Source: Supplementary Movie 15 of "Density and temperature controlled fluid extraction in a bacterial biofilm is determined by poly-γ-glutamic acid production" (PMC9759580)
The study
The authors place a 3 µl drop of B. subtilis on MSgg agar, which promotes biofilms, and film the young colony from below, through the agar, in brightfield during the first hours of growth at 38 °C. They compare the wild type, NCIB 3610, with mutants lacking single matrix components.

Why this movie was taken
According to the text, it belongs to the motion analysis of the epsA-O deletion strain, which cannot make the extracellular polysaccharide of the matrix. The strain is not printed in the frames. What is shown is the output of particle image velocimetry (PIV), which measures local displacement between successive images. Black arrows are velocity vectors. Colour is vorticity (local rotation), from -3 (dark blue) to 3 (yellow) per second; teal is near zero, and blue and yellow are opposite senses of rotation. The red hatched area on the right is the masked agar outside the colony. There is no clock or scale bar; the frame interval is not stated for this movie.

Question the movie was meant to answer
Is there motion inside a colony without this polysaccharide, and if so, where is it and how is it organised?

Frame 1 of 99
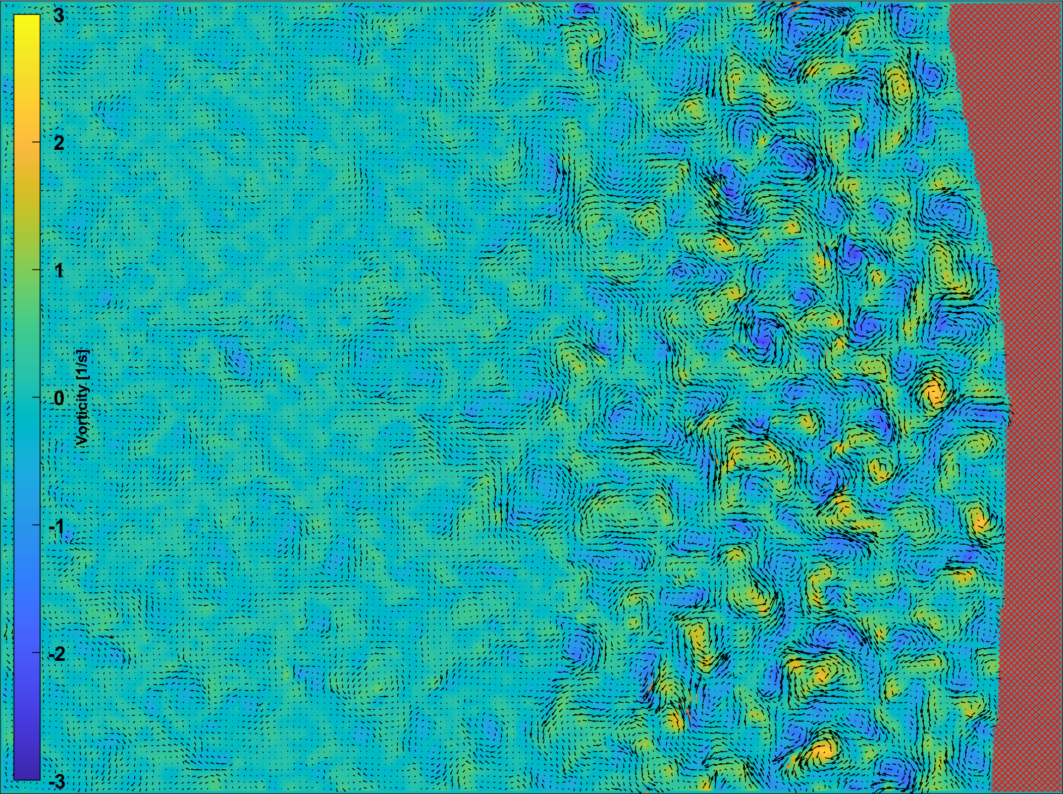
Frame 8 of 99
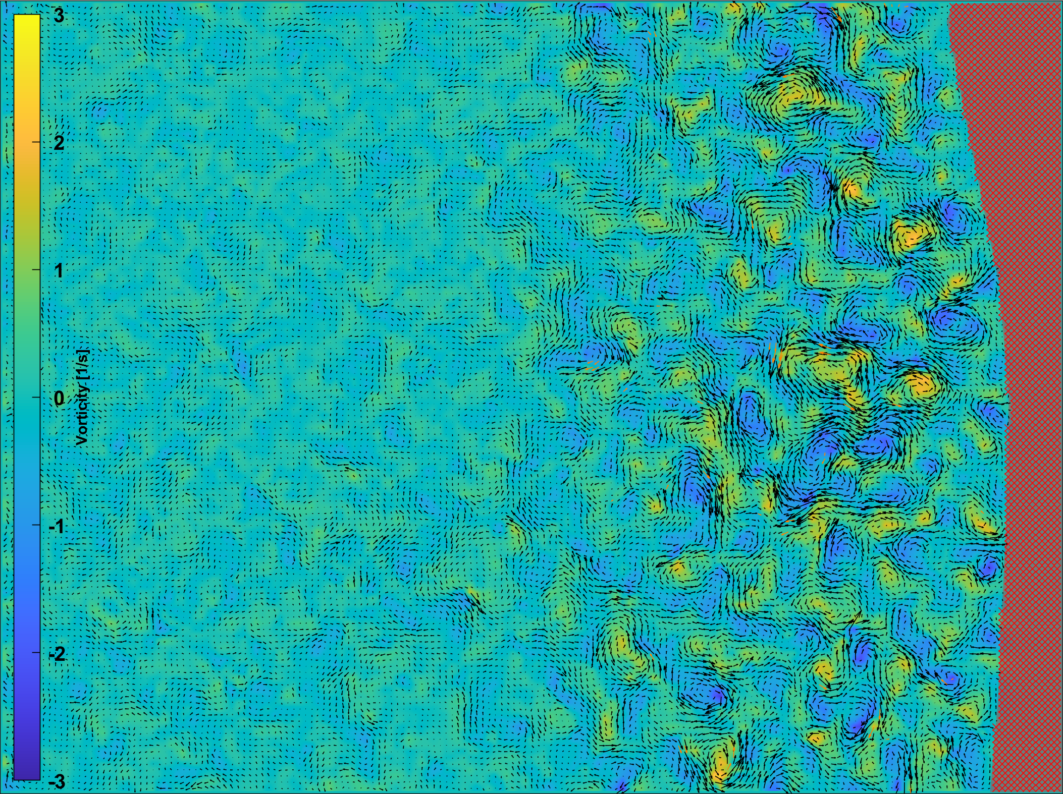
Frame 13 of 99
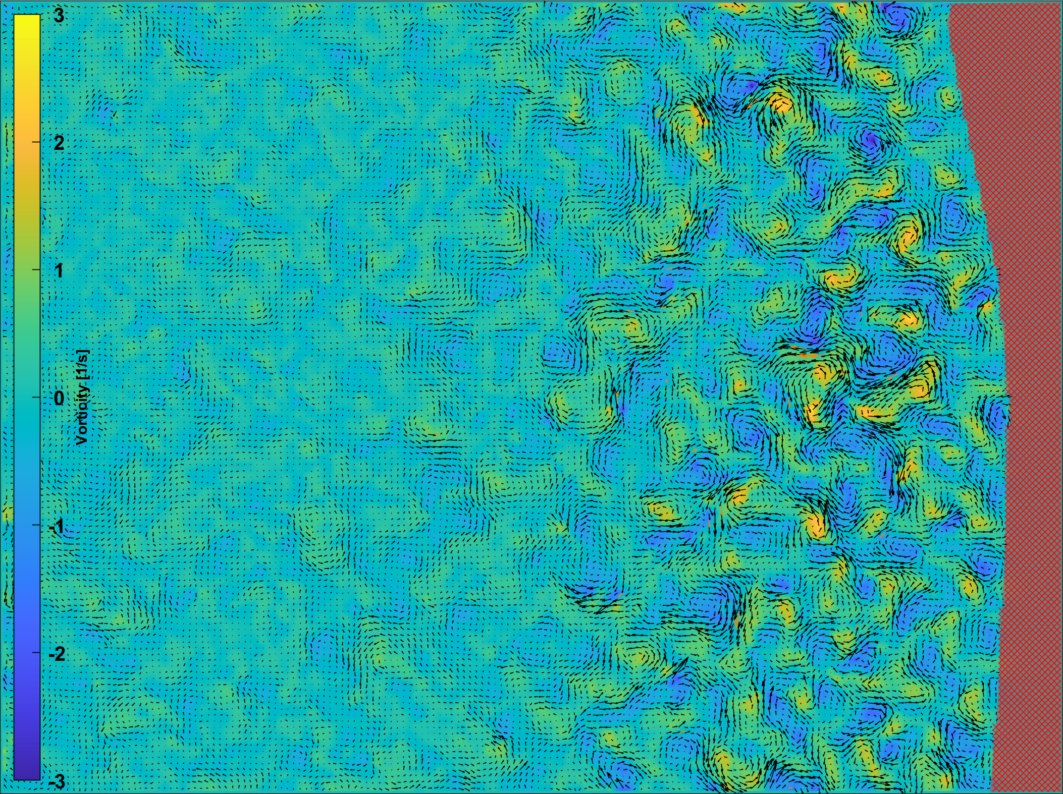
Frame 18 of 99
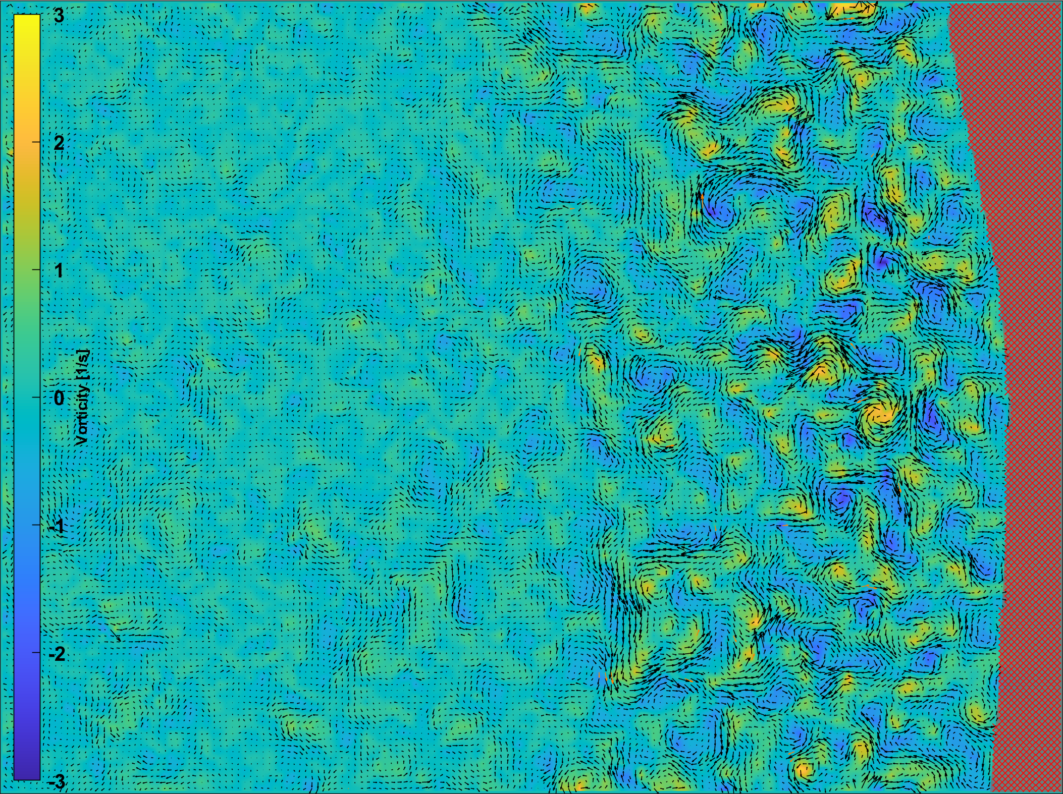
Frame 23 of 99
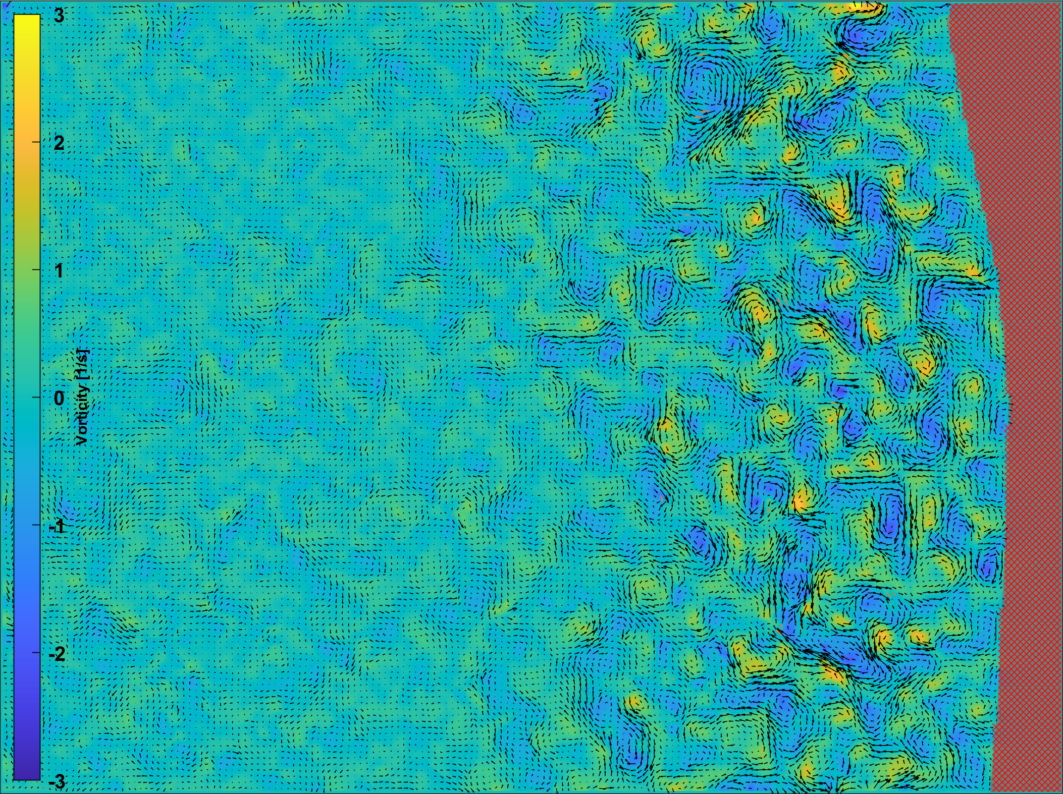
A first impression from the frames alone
The flow pattern is rebuilt far faster than the reported cell speed should allow. Seen: mid-band structures such as the ring at 30, the broad loops at 63 and the flanked stream at 78 are gone or reorganised within about five images. With the companion clock of 0.1 s per image, that is about half a second. The notes give speeds near 5 µm/s and opposite swirls about 30 µm apart, so advection across one swirl would take several seconds. Established: in ordinary bacterial turbulence, vortex lifetime is usually comparable to swirl size divided by speed. Here it seems about ten times shorter. The notes call the swirls momentary but do not treat this mismatch as an anomaly. Inference: either PIV underestimates the true swimming speed (sub-pixel displacements, averaging over stacked layers moving different ways, or dilution by stationary texture), or the time or velocity calibration is off, or cells change heading without carrying the pattern along. The last would be an unusual kind of active flow.

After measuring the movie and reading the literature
Swirls fade before their plotted flow could
In the one filmed colony lacking the matrix sugar, swirls fade in about 0.7 seconds, roughly three times sooner than the plotted speeds would carry cells across them; a similar wild-type film does the same, and the cause is not settled.

The finding asks why swirls in an epsA-O colony are rebuilt so fast when PIV gives speeds near 5 µm/s. The deciding test, tracking labelled cells, cannot be run here, and there is only one epsA-O recording.

What is seen: Movie 15 is the PIV of raw Movie 13. My own PIV on those frames matches its vorticity at |r| = 0.94, best at zero lag, which fixes 0.1 s per frame and a 900 µm field. Vorticity correlation halves in about five frames and reaches 1/e in 0.6-0.8 s. All three named structures keep nearly half their pattern at five frames and little at nine. Swirls correlate over about 12 µm, rms speed is about 5.5 µm/s and rms vorticity about 0.6 per second. Lifetime is therefore about three times shorter than transit, not ten.

The mismatch appears in two of two recordings where size, speed and lifetime were all measured: this one and wild-type Movie 2, whose PIV is noisier. Missing polysaccharide is thus not required. In wild-type Movie 4 swirls last 2.3-3.5 s and show little mismatch.

Cause is inferred. Synthetic movies show that PIV reads 0.80-0.85 of a known coherent flow, which closes little of the gap. Real texture decorrelates as fast as texture carried at two to three times PIV velocity, and vorticity is best followed at about three times. That could mean true flow of 10-15 µm/s. But the same PIV reads a synthetic 14.8 µm/s flow as 12.8, and outer-band texture has almost no stationary part to dilute it. Match quality is worse than in any coherent synthetic flow, and following the flow restores little (0.505 to 0.552). I therefore favour cells and layers that move faster and less coherently than their net flow, so that patterns are renewed rather than carried. In slow viscous flow vorticity is not conserved, so this is not exotic. Depth and single cells are unresolved, so reorientation and under-reading remain open.

The source paper calls the motion highly dynamic active turbulence and plots speeds; I found no lifetime or turnover comparison in the text, Methods, Figs 1 and 3, or the supplement with its Fig. 9. Rabani et al. (PMC3869797) reported the same kind of behaviour in Serratia: 20 µm whirls with a 0.15 s vorticity correlation time that hardly changes with speed. What is left is a new number in one B. subtilis mutant colony, and a caution that PIV speed there need not be cell speed.

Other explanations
(a) PIV under-reads a coherent flow of 10-15 µm/s, so transit is really about 1 s: about 25%. For: the 3x optimum; speed falls with window (6.1, 5.9, 4.6 µm/s at 12, 16, 32 px) and lag (5.9, 5.1, 4.3 at lags 1-3), although real decorrelation would do the latter too. Against, and important: the same PIV reads a synthetic 14.8 µm/s coherent flow as 12.8, so a coherent flow that fast would not appear as 5.7. Dilution by stationary texture could lower it (slope 0.23-0.72), but outer-band raw texture keeps only 0.01-0.06 of its correlation after 20-50 frames, so there is too little stationary texture there.
(b) Cells change heading in place without layers or faster motion: about 13%. For: lifetime medians stay 0.58-0.71 s over 42 tiles with vorticity rms 0.2-0.8 /s. Against: across 63 tiles lifetime does fall with vorticity (slope -0.23, r -0.42); cells are not resolved.
(c) Wrong clock or scale: about 1%; matched raw movie.
(d) PIV noise: about 1%; smooth decay, and independent PIV gives 0.605 at 0.5 s and 0.235 at 1 s.

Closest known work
Nearest opened: PMC3869797 (Rabani et al. 2013), dense Serratia marcescens at a drop surface. Same: PIV vorticity, whirls about 20 µm, mean speed proportional to mean |vorticity| with slope 8.8 (here rms ratio about 9 µm), 'very short-lived vortices' with vorticity correlation time about 0.15 s, correlation times fairly constant while speed changes. Differs: other species, monolayer, faster cells (colour scale 20-40 µm/s; mean speed not given in the text I read, so its lifetime-to-transit ratio is only approximate). Left as new: the number itself in a B. subtilis matrix mutant colony (1 recording) and the mismatch with the authors' PIV speed.
PMC9200279 (B. subtilis swarm to biofilm, passages opened): speeds and stationary aggregates; no vortex lifetime in the passages read.
PMC9529924 (mixed swarms): only the abstract passage returned.
PMC6203773 and PMC11929451 (B. subtilis vortices under confinement): abstracts only, not opened.

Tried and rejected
Calibration error and noise: rejected. Tenfold mismatch: rejected. Advection at PIV speed: rejected, factor 1 gains only 0.028 at 0.6 s. Stationary texture diluting PIV in the outer band: not supported. My own first reading, that 2-3-fold PIV under-reading is the main cause at 70%, was lowered to 25% because PIV recovers coherent flow that fast. A fixed lifetime-times-vorticity product: rejected, 0.13-0.45 in epsA-O, 0.38-0.93 in wild-type tiles with signal. In wild-type Movie 2 the 3x optimum is very weak (gain 0.013 ± 0.003). The quiet interior also decorrelates, at 1.4-4.5 µm/s. Wild-type DDM in a check used a wrong scale (0.935, should be 0.75 µm per px) and is not used. A check returned nothing; rerun as a check. Searches found no open paper on vortex lifetime in B. subtilis, or on PIV under-reading in dense bacteria, that settles it.

